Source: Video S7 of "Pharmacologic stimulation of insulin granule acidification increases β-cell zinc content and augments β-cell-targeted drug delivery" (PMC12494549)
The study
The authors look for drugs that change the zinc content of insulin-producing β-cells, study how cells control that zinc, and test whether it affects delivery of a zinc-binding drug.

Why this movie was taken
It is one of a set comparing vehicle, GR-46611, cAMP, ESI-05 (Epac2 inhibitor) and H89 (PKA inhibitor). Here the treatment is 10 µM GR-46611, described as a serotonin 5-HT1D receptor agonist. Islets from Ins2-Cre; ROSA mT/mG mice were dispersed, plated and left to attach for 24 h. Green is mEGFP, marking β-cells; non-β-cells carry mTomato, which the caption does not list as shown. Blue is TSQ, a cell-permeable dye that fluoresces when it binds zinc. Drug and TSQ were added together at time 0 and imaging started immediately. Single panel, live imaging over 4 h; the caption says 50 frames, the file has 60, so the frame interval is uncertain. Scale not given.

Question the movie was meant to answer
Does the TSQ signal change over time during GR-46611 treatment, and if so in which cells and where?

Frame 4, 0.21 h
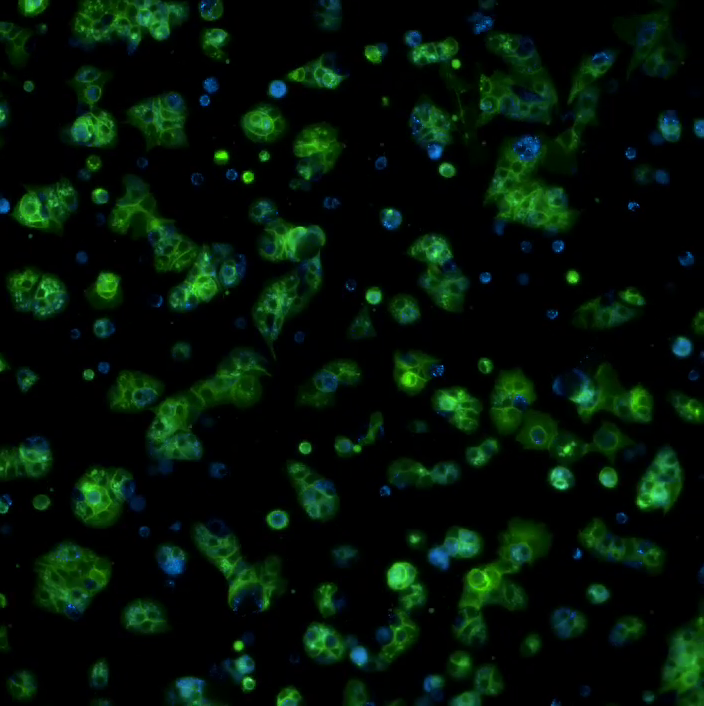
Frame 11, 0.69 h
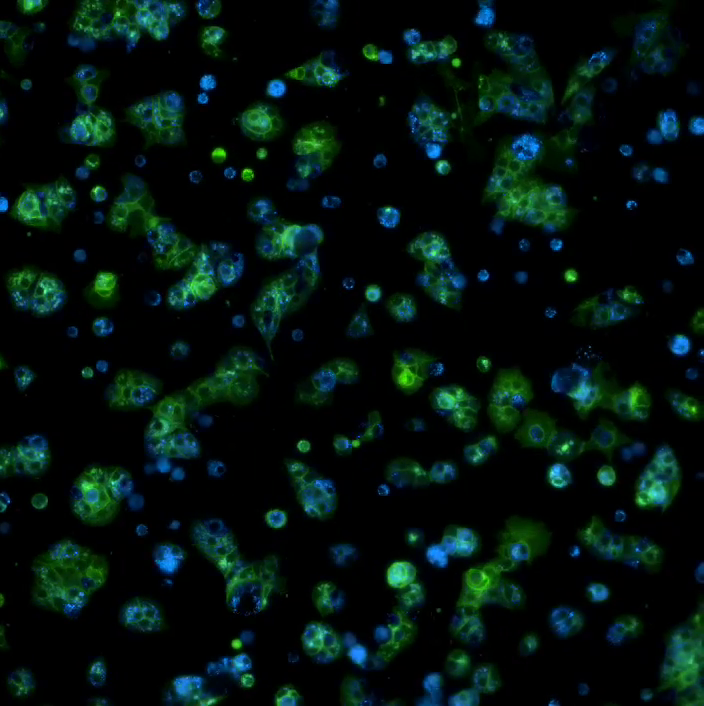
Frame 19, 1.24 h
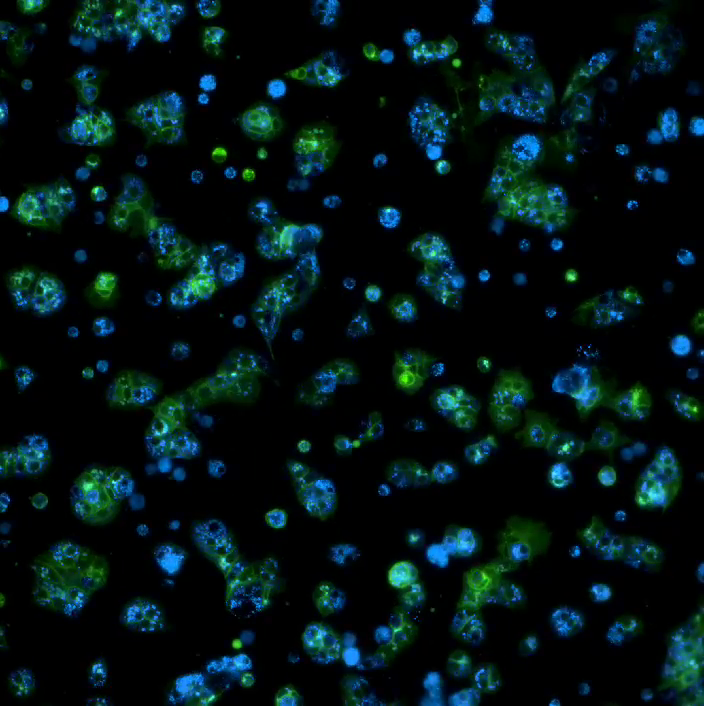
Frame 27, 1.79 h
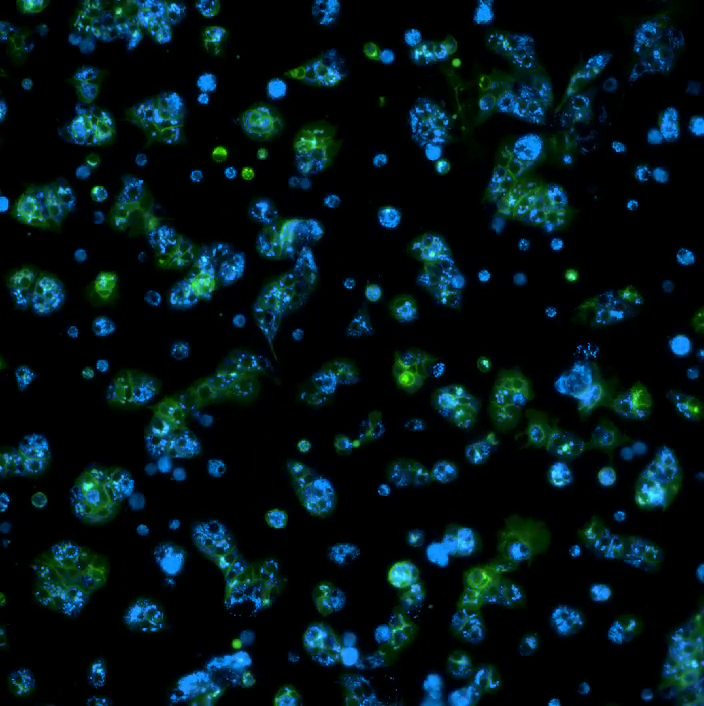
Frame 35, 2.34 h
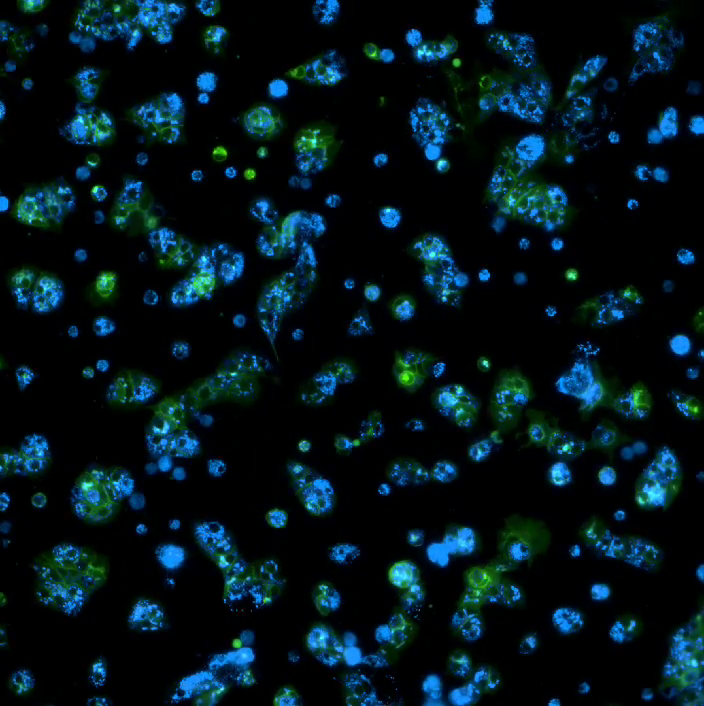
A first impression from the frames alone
A smooth, dark-centred body fills with puncta, becomes angular and appears to connect with an outlying cloud of puncta. Seen: at about 0.2-0.6 h the body is a smooth, rim-bright shape with a darker interior. By about 1.3-2.0 h the interior is bright and granular and the outline is angular. The outlying puncta are at first separated by a dark gap, but from about 2.3 h a column of puncta spans it and persists. Inference: a rounded cell may be spreading and sending a thin process toward the puncta, or collecting vesicles or debris from a neighbouring thin cell. A thin process that was always present may instead have become visible as its vesicles brightened. The notes mention the outside puncta but not the later bridge or the change of shape.

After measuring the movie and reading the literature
Zinc dye brightens over a gap already occupied
In one spot of an islet-cell culture a dark-centred rounded body slowly fills with zinc-dye spots and its far edge pulls in, but the 'bridge' to a nearby cloud of spots shows no late onset, because faint signal already occupied that gap at the start.

The test that would settle this, a membrane image across the gap, cannot be run: the movie shows no red channel and one focal plane. Everything below concerns one body and one cloud.

The body is real. It lies on the edge of a spread beta-cell group, with a GFP-bright cap below and a cloud of zinc-dye spots above. At first it is a smooth ball with a bright edge and dark middle. Its interior goes from about half of the edge signal at frame 4 to 0.86 at the end, much of it after two hours. Of three dark bodies measured here, all brighten inside but only this one fills relative to its rim, so filling is not a general rule. Its far edge moves in by about 6 pixels between frames 16 and 31 in a steady field: it retracts or settles on that side.

The claimed late connection did not hold up. The lowest point of the gap stays at about 0.14-0.33 of the cloud's peak throughout, with no step at 2.3 h. The region was occupied before the dye was bright: in frames 2-4, green over the cloud and gap lies at the 96th-100th percentile of matched-distance background in 11 of 12 bins. I infer a thin cell edge, but haze from out-of-focus material would look alike. Most spots do not move between frames, and the cloud drifts away from the body, so collection by the body is not indicated, though slow transport is not excluded.

Several measurements go against a simple in-place account. The middle of the gap reaches half-brightness about six frames after both ends, near 1.3 h. A local rise occurs in frames 33-41 and partly fades. The gap column is no brighter than its left neighbour from frame 16 on, so part of the 'bridge' is the body's apex and its halo. And of three similar clouds in vehicle movie S1, only one shows the early haze. I therefore restrict the claim to this site.

No full body-plus-bridge arrangement was seen in five other movies; loose clouds in vehicle S1 show that clouds do not need the drug. The source paper plots average dye signal and low-magnification fields and the passages read do not mention this structure. Islet macrophages are known to hold beta-cell granules, and dispersed islet cells spread thinly. Cell identity, vesicle identity and cause remain untested. The likeliest reading is ordinary: dye loading reveals faint material already in the gap while a rounded cell settles.

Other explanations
1. The body or the cloud's cell extends a process and closes the gap: about 12%. For: middle gap rows lag both ends by about 6 frames; local rise in frames 33-41; apex points at the cloud. Against: gap signal from the start, no step at 2.3 h, nearly equal half-times at rows 360-366.
2. The body collects vesicles or debris from the cloud: about 5%. For: interior fills relative to rim here and in neither of the other 2 dark bodies, which lack a comparable adjoining cloud. Against: cloud box brightens from 0.2 to 89, puncta number stays about 7-11, and the cloud drifts away.
3. Optical bridge from the halo of two bright objects, display range and compression: about 15% as main cause, and certainly a contributor. For: the gap column is no brighter than its left neighbour from frame 16 on. Against: green haze in frames 2-4, before bright dye.
4. Body or cloud belongs to a non-beta cell such as a macrophage or stromal cell: identity not testable without red; compatible with the main claim.
5. The dark interior is a nucleus, cyst or vacuole under or beside brightening cytoplasm: compatible with the main claim, open.

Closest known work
Nearest opened: PMC12494549 itself (passages): rising TSQ in dispersed islet cells, attributed to granular zinc. Same signal and preparation; differs in reporting averages only. What is left as new is a description of one body and one cloud, not a new phenomenon.
PMC5938291 (opened in passages): islet macrophages extend filopodia and hold intact beta-cell granules; bears on the collecting rival, but in intact islets with marked macrophages.
PMC5388888 (opened in passages): dispersed islet cells spread as adherent monolayers with resolved insulin granules; no live zinc dye.
PMC6697679 (abstract only): delta-cell filopodia with secretory machinery; a lead only.
PMC11257967 (abstract only): review of protrusions for transfer; a lead only.

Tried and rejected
Solidity/circularity for 'angular': threshold excludes the dark interior early and merges the cap late. High-pass granularity over mean: fell 0.5 to 0.1, dominated by compression. Raw gap box: contaminated by early puncta, replaced by trough ratio. Drift as cause of edge movement: field shift is about 0.2 px or less at frames 19-31. My earlier statement that the column stands out from its flanks: withdrawn for the left side. My earlier statement that two other dark bodies fill in the same way: withdrawn; they brighten but do not fill relative to their rims. Automated cluster count across movies: too noisy, and it lost the known cloud at frame 41. Early haze as a general property of clouds: found in 1 of 3 in S1.

